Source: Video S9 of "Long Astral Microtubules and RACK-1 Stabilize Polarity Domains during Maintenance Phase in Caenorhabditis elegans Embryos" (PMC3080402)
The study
The authors film one-cell Caenorhabditis elegans embryos and use RNAi by feeding to reduce individual proteins, asking how microtubules, particularly astral microtubules, relate to anterior-posterior polarity of the cell cortex.

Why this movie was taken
It shows an embryo from a worm fed rab-11 RNAi, diluted 1:1 with empty-vector bacteria to weaken the effect. RAB-11 is a small GTPase of recycling endosomes. The embryo expresses mCherry-PAR-6 (red; anterior cortical polarity protein), GFP-PAR-2 (green; posterior cortical polarity protein) and GFP-TBB-2 (green; tubulin, marking microtubules), so two markers share the green channel. Single panel, one mid-focal plane, live spinning disk confocal; anterior left, posterior right. Recording in this strain was planned from pseudocleavage through the end of cytokinesis. The paper states 20 s between frames and playback at 7 frames per second, but 186 frames at 20 s seems long for this period, so real timing is uncertain. No clock or scale bar is visible in the frames seen.

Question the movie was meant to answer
How do the two cortical PAR domains and the microtubules behave during the first cell division when RAB-11 is reduced?

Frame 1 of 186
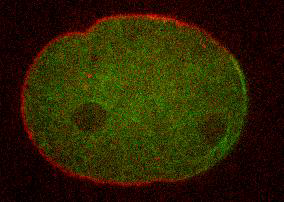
The one-cell *C. elegans* embryo is dividing its cortex into two opposing territories before it divides itself. Normally, cues from the sperm centrosomes, and the actomyosin flow they trigger, move PAR-6 and its partners toward the anterior, while PAR-2 loads onto the cleared posterior membrane; mutual exclusion then keeps the domains apart. The pronuclei meet, and the spindle forms and shifts posteriorly under cortical pulling on astral microtubules, giving a larger AB and a smaller P1. Here RAB-11, a GTPase of recycling endosomes, is partially reduced, to ask whether microtubule organisation and PAR domains change together.

This embryo is already polarised and at about pseudocleavage. mCherry-PAR-6 lines the anterior and much of both flanks, fading where a smaller posterior cap of GFP-PAR-2 begins. One flank is indented, probably by the pseudocleavage furrow, which lies within PAR-6 cortex rather than at the boundary. Two pronuclei exclude the markers and are still far apart: presumably the maternal one in the anterior half and the paternal one near the posterior cortex. A bright GFP patch between the paternal pronucleus and that cortex may be centrosomal microtubules, but PAR-2 shares the channel. No spindle has formed, so the RNAi has not prevented initial polarisation.

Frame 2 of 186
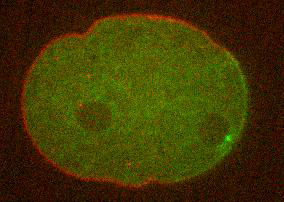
The paternal centrosomes are becoming recognisable as a microtubule-organising centre. The diffuse GFP patch behind the paternal pronucleus now contains a compact bright focus, wedged between the nucleus and the posterior cortex. A point this far inside the membrane fits GFP-tubulin at a centrosome better than PAR-2, which strengthens the earlier reading. Since only one frame has passed, the centrosome may have moved into the focal plane rather than suddenly nucleated more microtubules. Only one focus is clear, so the second centrosome is probably out of plane.

The cortex is still contracting: the first indentation persists, and a small notch has sharpened on the opposite flank, near the posterior limit of strong PAR-6. The two are not directly opposite, so this looks like uneven actomyosin ruffling rather than a closing ring. The PAR-2 cap has not clearly expanded, and the pronuclei remain far apart, the maternal one perhaps shifting slightly posteriorly. The overall brightening inside and outside the embryo is not protein accumulation.

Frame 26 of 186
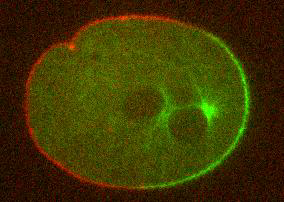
The embryo is completing polarity establishment while its pronuclei gather on centrosomal microtubules. GFP-PAR-2 has loaded strongly onto the posterior cortex, reaching about mid-length on one flank but less far on the other, as PAR-6 retreats. Mutual exclusion is therefore working despite reduced RAB-11. The anterior PAR-6-lined furrow deepened, then began relaxing, and the smaller notches smoothed out, as expected when pseudocleavage contractility falls.

The maternal pronucleus moved posteriorly, slowly and then faster, while the paternal one left the cortex with its centrosome. In other work, dynein draws the maternal pronucleus along these microtubules. Two asters are now visible on roughly opposite sides of the paternal pronucleus, one between it and the maternal pronucleus; their fibres curve around the nuclei.

A smaller third nucleus-like body came into the focal plane early in this interval and travelled with the maternal pronucleus. It could be extra maternal chromatin kept by failed polar body extrusion: no polar-body-like GFP spot lies outside this embryo, whereas the study's control embryo has one at its anterior end and only two pronuclei. Chromatin is unlabelled and a polar body could lie out of plane, so this remains a guess, as does any link to the RNAi.

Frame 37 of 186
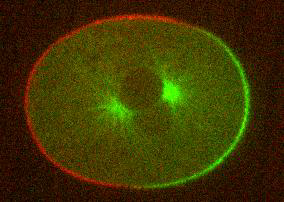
The two pronuclei have met and moved toward the cell centre with their centrosomes, setting up the first spindle. The paternal pronucleus and posterior aster moved anteriorly while the maternal one changed little along the long axis, so the pair now lies side by side across the cell, between the asters. The asters sit farther apart, on a slightly tilted anterior-posterior line. In other work, dynein pulling on microtubules drives this centration, so reduced RAB-11 has not blocked it here.

The posterior aster grew markedly midway through, consistent with centrosome maturation before mitosis; the anterior one faded, then sharpened, probably by crossing the focal plane. The paternal pronucleus now contrasts poorly, from defocus or early envelope permeability. The third nucleus-like body has left view, so its fate is unknown.

The pseudocleavage furrow flattened completely, yet the PAR-6/PAR-2 boundaries held, still uneven between flanks: the cortex appears to be maintaining polarity.

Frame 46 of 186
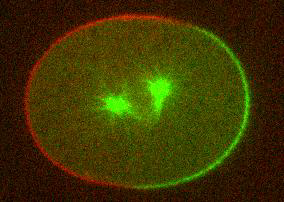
The embryo is entering mitosis: the nuclear envelope has become permeable and the centrosomes are starting to build the spindle. The remaining dark pronucleus, probably the maternal one, kept excluding GFP-tubulin while its outline narrowed and blurred, then lost its contrast within two or three frames, and GFP-tubulin began to enter the space. Only a small, dim gap remains between the poles. The asters became brighter and more compact and moved closer together. About half of that approach came while the nucleus was still dark between them, so a shrinking or shifting nucleus, and not only its breakdown, probably let them close in.

The first spindle microtubules are not straight between the poles. The posterior aster grew a thick, tapering bundle along the side of the pronucleus, and a fainter arm from the anterior pole bends toward the same place, near where the paternal pronucleus was last seen. They are probably capturing chromosomes lying off the pole-to-pole line, although chromatin is unlabelled. Whether this bend reflects reduced RAB-11 or just the side-by-side pronuclei is unclear.

The PAR-6 and PAR-2 boundaries barely moved, so cortical polarity persists through mitotic entry.

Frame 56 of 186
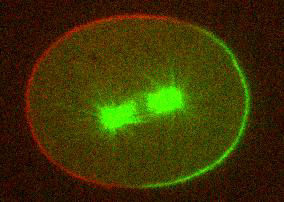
The embryo has turned its bent early array into a compact bipolar spindle, now probably at metaphase. GFP-tubulin first formed a cage of curved fibres around the dim space between the poles, as expected when microtubules invade the region of the broken-down pronuclei. The cage then narrowed and the posterior pole's side arm was drawn into line, leaving two dense half-spindles. The narrow dim band between them is probably the chromosome plate, which would exclude tubulin; fine fibres still cross its edge. Early anaphase cannot be excluded without a chromatin marker.

The bend was therefore a transient stage of chromosome capture, so reduced RAB-11 has not prevented bipolar assembly. The poles have moved apart, mostly by the posterior one moving posteriorly, but the whole spindle is barely off centre and still tilted from the long axis. Asters radiate from both poles, while the PAR-6/PAR-2 boundaries remain essentially fixed and unequal between flanks.

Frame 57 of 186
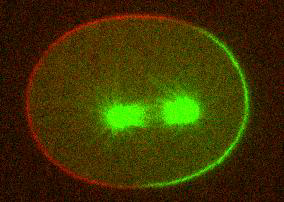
The embryo is now displacing its spindle posteriorly while elongating it, which probably marks the start of anaphase. In a single frame, the posterior pole moved toward the PAR-2 cortex and swung sideways toward the long axis. The anterior pole also shifted posteriorly, but only about half as far, so the spindle is longer, clearly off centre and much less tilted.

The tubulin-poor band between the half-spindles roughly doubled in width without the half-spindles obviously shortening. Chromosomes separating as the poles move apart would explain this, but a change in focus could contribute and chromatin is unlabelled. In other work, cortical dynein pulls harder on posterior astral microtubules under PAR control. The greater posterior pole movement fits that imbalance, suggesting that it survives partial RAB-11 loss. The sideways swing may be the first spindle rocking, or simply alignment.

The PAR-6/PAR-2 boundaries did not move, so the spindle is shifting within a stable polarity pattern, and no cleavage furrow has formed.

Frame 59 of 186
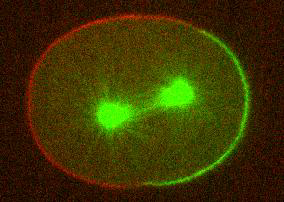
The embryo is in anaphase B, pulling its spindle poles further apart while the posterior pole swings sideways. Only the posterior pole swings strongly, in steps over both frames, toward the flank where PAR-2 reaches less far. In other work, such rocking arises when cortical dynein pulls on posterior astral microtubules, alternating between flanks. A single swing is not yet an oscillation, but alignment alone now looks less likely, because the spindle is tilting away from the long axis again.

The anterior pole supplies most of the lengthwise elongation, moving anteriorly, mainly in the second frame, while the posterior pole drifts slightly back. Posterior displacement has therefore paused, though the spindle remains off centre.

The gap between the half-spindles keeps widening and is now bridged by thin GFP-tubulin fibres, probably the central spindle forming between separating chromosomes. This strengthens the anaphase reading. The PAR-6/PAR-2 boundaries are nearly unchanged and no furrow has formed, so partial RAB-11 loss has not blocked anaphase onset or asymmetric pole motion.

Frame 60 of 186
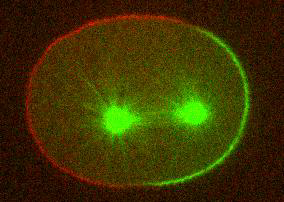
The embryo is now rocking its anaphase spindle: the posterior pole has reversed, swinging back toward the flank where PAR-2 reaches further. This reversal is stronger evidence for oscillation than the earlier single swing, and fits cortical dynein pulling on astral microtubules from alternating sides. The anterior pole moves much less and toward the same flank, so the spindle both rotates nearly parallel to the long axis and shifts sideways.

Posterior displacement has resumed, with the posterior pole moving further than the anterior one. That difference lengthens the spindle and widens the space between the half-spindles, where the bridging GFP-tubulin is now fainter, perhaps through defocus. Astral fibres are clearer around the anterior pole, one extending far toward the anterior flank, so microtubules still grow long in this partial RNAi.

A stretch of PAR-6 cortex on that flank has flattened slightly, possibly renewed contractility, but there is no cleavage furrow. The PAR-6/PAR-2 boundaries remain fixed.

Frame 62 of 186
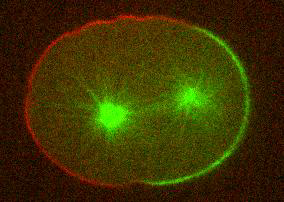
The embryo is still rocking its spindle in late anaphase, with the posterior pole making much the larger swings. That pole first goes a little further toward the flank where PAR-2 extends furthest, then reverses and crosses toward the opposite flank in one frame, a much larger step. This second reversal makes oscillation the best reading, consistent with alternating cortical pulling on astral microtubules, although frames this far apart cannot give the true period. The anterior pole moves less sideways but drifts anteriorly, adding modest elongation, while faint fibres still bridge the spindle.

The posterior GFP-tubulin mass looks smaller and then like a loose star, while the anterior stays dense. The change is abrupt and comes with the large swing, so the pole has probably moved out of the focal plane; centrosome disassembly is not needed to explain it.

PAR-6 cortex on the flank with less PAR-2 is now ruffled, probably by renewed actomyosin contractility. A slight notch near the opposite PAR-6/PAR-2 boundary could be an early furrow, but there is no clear ingression. The boundaries hold, but PAR-2 has begun to thin at the posterior pole itself.

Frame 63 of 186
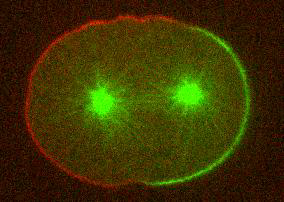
The embryo is elongating its late-anaphase spindle and probably beginning cytokinesis. This time the anterior pole makes the large move, forward and sideways toward the flank with less PAR-2, while the posterior pole barely shifts. The spindle therefore lengthens, tilts less and returns close to the cell's midline, though it remains nearer the posterior end. The anterior aster may be following the posterior pole's last swing, or being pulled by its own astral microtubules; the frames cannot separate these.

The posterior GFP-tubulin mass is dense again, as expected if that aster had only left the focal plane.

The cortex now has shallow indentations on both flanks near the spindle's midpoint, one within PAR-6 cortex and the other at the PAR-6/PAR-2 boundary. Their rough alignment suggests that actomyosin is assembling a cleavage furrow, although ruffling remains possible. Faint fibres persist between the poles, and the PAR boundaries hold.

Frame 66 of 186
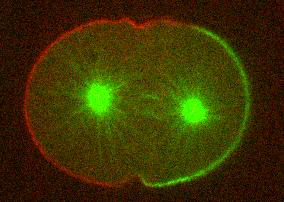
The embryo has now begun cytokinesis: the two shallow dents have deepened into opposing notches, which makes ruffling an unlikely explanation. They change little at first, then sharpen together, particularly in the last frame. An actomyosin ring is probably tightening here. One side cuts into PAR-6 cortex and the other forms at the PAR-6/PAR-2 boundary, so the furrow does not simply follow the polarity border. It starts near mid-embryo, slightly anterior to the spindle's midpoint, so unequal daughter size is not yet evident.

The spindle is still rocking. The anterior pole moves briefly toward the flank with more PAR-2, then returns as the posterior pole swings strongly toward that flank, reversing the tilt. Elongation is modest and slowing. Short GFP-tubulin fibres, some bowed, now stand out midway between the asters, supporting a central spindle; in other work, it and the asters both help position the furrow.

The PAR boundaries remain unequal and nearly fixed, but the amount of PAR-2 is changing inside its domain: it has fallen by nearly half at the posterior pole since early anaphase, and less on the flanks. Cytoplasmic signal did not drop to match, so bleaching is a poor explanation; cortical flow toward the furrow or release from the membrane could do this. The study's control embryo also loses polar PAR-2 at this stage, so it need not reflect RAB-11.

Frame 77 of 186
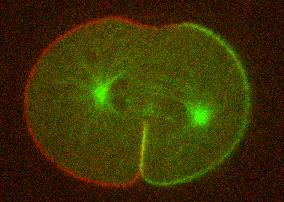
The embryo is in telophase and, for now, cleaving almost entirely from one side. The furrow on the flank where PAR-2 reaches further grows inward steadily, about two-fifths of the way across, while the opposite sharp notch relaxes into a broad, shallow dip. In other work, the ring normally closes off-centre with anillin and septins, and the study's control embryo also furrows mainly from one side, so this need not reflect RAB-11 loss. PAR-2 leads along the furrow, then overlaps PAR-6, probably because two apposed membranes, one per daughter, are unresolved.

PAR-2 keeps thinning at the posterior pole and along the flank beside the leading furrow, but not on the other flank, where its edge creeps toward the dip. PAR-2-bearing cortex may be drawn toward the furrow, although release from the membrane would also thin it.

Rocking has died down as the centrosomes shrink, the anterior one most, probably through mitotic-exit disassembly, although defocus could contribute. Microtubules now curve around a dark zone beside the anterior aster, probably a reforming nucleus. The central spindle fibres condense into a small patch just ahead of the furrow tip. The furrow lies near mid-length, so the daughters promise only slight inequality.

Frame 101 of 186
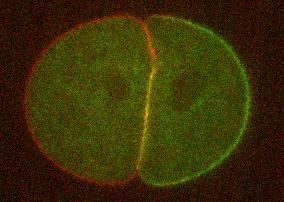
The embryo has closed its cytokinetic furrow and become two cells, AB and P1, each leaving mitosis. The leading furrow kept ingressing, then the opposite dip re-formed as a sharp notch beside the PAR-2 boundary and grew in to meet it about halfway through this interval. The late furrow supplied about a quarter of the new boundary. Furrowing from first notch to meeting took about 24 frames, against 8 or 9 in the study's single control embryo, so cytokinesis was slow here.

The advancing tip bent the central spindle into an arc of GFP-tubulin, which then collapsed to a small spot beside the boundary, probably a midbody, before fading. The anterior aster flattened against its nucleus and vanished; the posterior one lasted longer as a streak. Since cortical PAR-2 did not fade over the same frames, bleaching alone cannot explain this loss. Both daughters show tubulin-excluding nuclei.

AB is only slightly larger, by about 15% in this plane. PAR-2 still marks P1's outer cortex and PAR-6 AB's, but the late segment of their contact is PAR-6-rich and PAR-2-poor, so P1 may have inherited some PAR-6 membrane there.

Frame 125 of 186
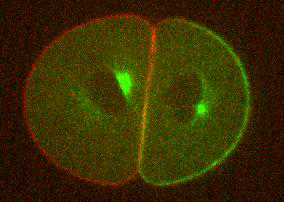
AB and P1 are now rebuilding their centrosomes for the second division. Both nuclei grow first, with little GFP-tubulin around them. Compact signals then appear beside each nucleus and intensify, fastest late on, as expected when maturing centrosomes recruit γ-tubulin. P1's focus forms where its earlier streak lay, so that streak probably marked a surviving centrosome.

In AB, a large aster presses against the nucleus on the side facing P1, and a fainter arc, probably the partner centrosome's microtubules, lies across the nucleus. P1 shows one smaller focus with fibres curving around its nucleus. In other work AB enters mitosis first; its larger aster fits that, but focal plane could exaggerate it. Both nuclei still exclude tubulin, so their envelopes are probably intact.

The kinked contact straightened, probably as furrow tension relaxed. PAR-2 roughly halved in the middle of the contact, enlarging the PAR-2-poor stretch beside the late segment, but stayed strong toward the opposite end. It also drew back along P1's outer flank next to that poor stretch and rose slightly at the posterior pole. P1 may therefore be repolarising, but with its PAR-2 domain tilted toward one flank; partial RAB-11 loss has not prevented this.

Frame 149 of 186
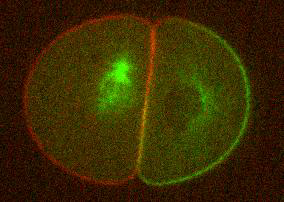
AB has entered its second mitosis while P1 is still in prophase. In AB, the faint arc became a second aster on the far side of the nucleus, confirming the partner centrosome. The two asters held their places against the intact nucleus, then quickly rounded up and drew closer as it lost contrast, about six frames before the end of this interval. GFP-tubulin now fills the space between them, as expected when the envelope becomes permeable and spindle assembly begins. The asters separated on an oblique axis, nearer transverse than anterior-posterior, though depth is unresolved.

P1's nucleus still excludes tubulin. A second bright site, probably its other centrosome, appeared along the posterior face, then both softened into an arc, more likely from defocus than disassembly. A small dark body lay beside one focus for more than ten frames, divided from the main nucleus by a thin strand of microtubules; it could be a micronucleus or a nuclear lobe, perhaps descended from the zygote's extra nucleus-like body.

In other work, PAR-dependent cell-cycle regulators make AB divide about 2 min before P1 [PMC7859328]. AB again leads here despite nearly equal daughters, and PAR-2 stays on P1's posterior cortex, suggesting polarity still has functional consequences.

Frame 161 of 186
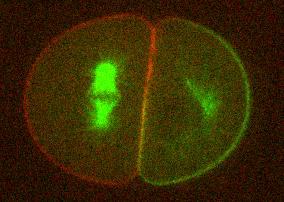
AB has assembled a compact bipolar spindle and is probably at metaphase, with P1 still behind. GFP-tubulin first thinned into a dim, bent array between AB's two poles, then rapidly condensed into dense half-spindles, one ahead of the other. The narrow tubulin-poor band between them is probably the chromosome plate, though without a chromatin marker early anaphase is possible. Because the halves brightened in turn while P1 did not, the spindle probably also tilted into the focal plane, so not all the gain is new microtubules.

AB's spindle also swung from oblique to nearly transverse and moved away from P1 toward its cell's centre. In other work, AB normally divides transversely while P1 aligns its spindle along the long axis, so partial RAB-11 loss has not disrupted AB's orientation here.

P1's nuclear region has lost contrast, but no fibres have entered it, unlike AB's when its envelope became permeable, so the nucleus is more likely drifting out of focus. P1's posterior focus gained a straight arm along one side of the nucleus, but no spindle has formed. PAR-2 still covers P1's posterior cortex.

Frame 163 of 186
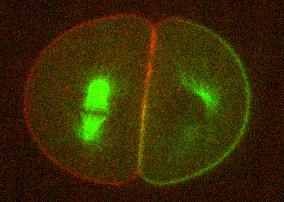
AB is holding its chromosomes at a probable metaphase plate while the whole spindle slides along its own axis. Pole-to-pole length hardly changes, and the tubulin-poor band becomes straighter and sharper rather than wider, which favours metaphase over early anaphase. The spindle moves toward the flank where the AB-P1 contact retains PAR-2, going off centre, and tilts slightly. Unequal pulling or pushing on astral microtubules could do this, but the frames cannot identify the force. One half-spindle dims and then recovers within two frames, so the spindle is probably also rocking in depth rather than losing and rebuilding microtubules.

P1 is gathering microtubules around its tubulin-poor nuclear region. The posterior focus and its arm become a brighter, curved bundle, and a faint patch appears on the opposite side, perhaps the other centrosome or its fibres. The fibres follow the edge of the nuclear region without entering it, so this looks like centrosome maturation in prophase rather than spindle assembly. The cortical PAR pattern is unchanged.

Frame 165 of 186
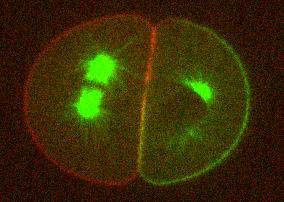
AB is shuttling its spindle back across the cell, toward the flank where the AB-P1 contact is rich in PAR-6. It moves slightly at first, then further in the second frame, reversing the previous drift. Because the poles travel together with little change in overall length, the net force on the whole spindle has probably switched direction. Clearer astral fibres, one reaching toward the end of the contact, are candidates for transmitting it. The tubulin-poor band has widened modestly and lost its sharp edges, so AB may be starting anaphase, although tilt or defocus could look similar without a chromatin marker.

P1 is still in prophase while its centrosomes mature. Its posterior bundle became a dense wedge, and the opposite patch resolved into a small focus with fibres, supporting a second centrosome. The space between them stays tubulin-poor and no fibres cross it, so the envelope is probably intact. These sites lie nearly transverse; in other work, P1's centrosomes normally rotate onto the long axis. Rotation may be late or impaired, but depth is unresolved. The PAR pattern is unchanged.

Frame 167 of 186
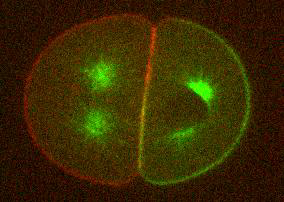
AB has now probably entered anaphase and is elongating its spindle. The tubulin-poor band widens in both frames and the poles move apart by about a third, which tilt alone would not easily produce. The pole nearer the PAR-2-containing part of the AB-P1 contact makes most of the move, while the other drifts slightly the same way. The spindle therefore lengthens, turns closer to transverse and reverses its last shift. AB took about 23 frames from envelope breakdown to this point, against about 14 in the zygote, so its mitosis was slow; a spindle checkpoint delay is possible, but nothing here reports it.

Both half-spindles stay dense at first, then dim sharply into loose stars. P1's wedge stays bright, so bleaching or weaker illumination cannot explain this. Such an abrupt, paired drop suggests that the spindle left focus, although microtubule loss during anaphase may contribute.

P1's wedge extends fibres along one side of its nuclear region, and the opposite focus becomes a brighter streak along the other. The clear dark space between them fits an intact envelope. The two sites have not rotated onto the long axis, and AB has no furrow yet.

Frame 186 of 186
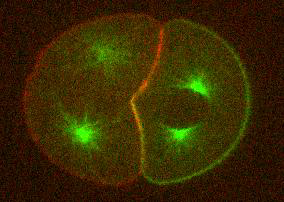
AB is completing anaphase and has probably begun cytokinesis, while P1 remains in prophase. AB's poles move steadily apart toward opposite flanks, to about 1.7 times their starting separation, and thin GFP-tubulin fibres bridge them for several frames, probably the central spindle. The AB-P1 contact then folds into AB, slowly at first and then sharply. The fold lies roughly midway between the poles, as expected if an actomyosin furrow is ingressing from the P1 side; passive bulging of P1 is less likely. It forms near the PAR-6-rich to PAR-2-containing transition, and PAR-2 regains strength in the mid-contact as the fold grows. AB's outer cortex has no clear matching notch. Both asters brighten and dim within single frames, and the one nearer the PAR-6-rich part of the contact ends dimmer, so much of the flicker is focus.

P1's second focus has grown into a distinct aster, and fibres from both centrosomes cup the tubulin-poor nucleus, which still appears intact. The centrosomes remain nearly transverse, so rotation is late or impaired; reduced RAB-11 could contribute, but rotation may simply follow. The movie ends before P1 aligns its spindle, with PAR-2 still on its posterior cortex: cortical polarity persists even though spindle orientation remains unresolved.

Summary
The zygote's opposing PAR domains bias forces on astral microtubules, while centrosomes gather the pronuclei and build the spindle. Times use the stated 20 s interval; zygote breakdown to furrow onset takes about as many frames here as in the study's control, so both fit one interval. At frame 1 (0 min), PAR-6 lined most cortex and PAR-2 a small posterior cap. By frame 26 (~8 min), PAR-2 covered roughly the posterior half, unevenly between flanks. The pronuclei met by frame 37 (~12 min), mitosis began by frame 46 (~15 min), and a bipolar spindle stood near mid-cell at frame 56 (~18 min). It shifted posteriorly, elongated and rocked through frames 57-66 (~19-22 min). A mainly one-sided furrow closed near frame 90 (~30 min), giving an AB about 15% larger than P1 in this plane. AB re-entered mitosis near frame 143 (~47 min), probably started anaphase near frame 166 (~55 min) and was folding inward from the P1 side at frame 186 (~62 min). P1 was still in prophase, its centrosomes nearly transverse.

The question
Partly. PAR-2 expanded as PAR-6 retreated (frames 1-26), and the boundaries then stayed nearly fixed, though oblique, through spindle assembly, rocking and furrow onset (frames 37-66). PAR-2 amount was not fixed: it fell by about 60% at the posterior pole during anaphase and telophase (frames 58-74). The control embryo also loses polar PAR-2 in anaphase, so this is not clearly an effect of the RNAi. Microtubules formed asters, a transiently bent array (frame 46), a bipolar spindle (frame 56) and visible astral fibres (frames 60-63). The posterior pole moved and rocked more (frames 57-62), which suggests that cortical force asymmetry survived. In this embryo, partial depletion was therefore compatible with both systems. In other work, RAB-11 depletion altered spindle position and AB-P1 timing with variable penetrance, without the smaller PAR-6 domain seen after RAB-5 loss [PMC3335856]. One embryo, with one control, no depletion measure, one focal plane and PAR-2 sharing tubulin's channel, cannot show whether astral microtubules were shorter or domains subtly altered.

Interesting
1. The embryo slowed after a normally timed first mitosis. Zygote breakdown to anaphase took about 14 frames, similar to the control, but furrowing took about 24 frames against 8 or 9, AB's breakdown to anaphase took about 23, and P1 lagged AB's breakdown by at least 43 frames (about 14 min; wild type is roughly 2 min [PMC7859328]). P1 delays more than AB under replication stress [PMC5058509], so stressed or extra DNA could contribute, as could a spindle checkpoint, phototoxicity or the RNAi itself. The lag is clear, its cause unknown. Test with histone and PCNA markers, lower light, control embryos filmed as long, and *chk-1*, *atl-1* or *mdf-1* co-depletion.

2. A third nucleus-like body travelled with the maternal pronucleus by frame 26, and no polar-body-like GFP spot lay outside, unlike in the control. This suggests failed polar body extrusion, which in other work depends on an intact eggshell [PMC1635065]; moderate confidence. A small dark body beside P1's nucleus (frames 130-143) could be its descendant. Film meiosis with histone and membrane markers, comparing control and *rab-11* RNAi.

3. Part of the AB-P1 contact stayed PAR-6-rich and PAR-2-poor (frames 90-186), PAR-2 also thinned in mid-contact for a time, and P1's centrosomes had not aligned. The oblique first PAR boundary may have left P1 with a tilted PAR domain, affecting rotation. The pattern is clear, the link is speculative, and rotation may simply be late. Use three-dimensional imaging, label PAR-6 in P1 alone, and follow P1 through division.

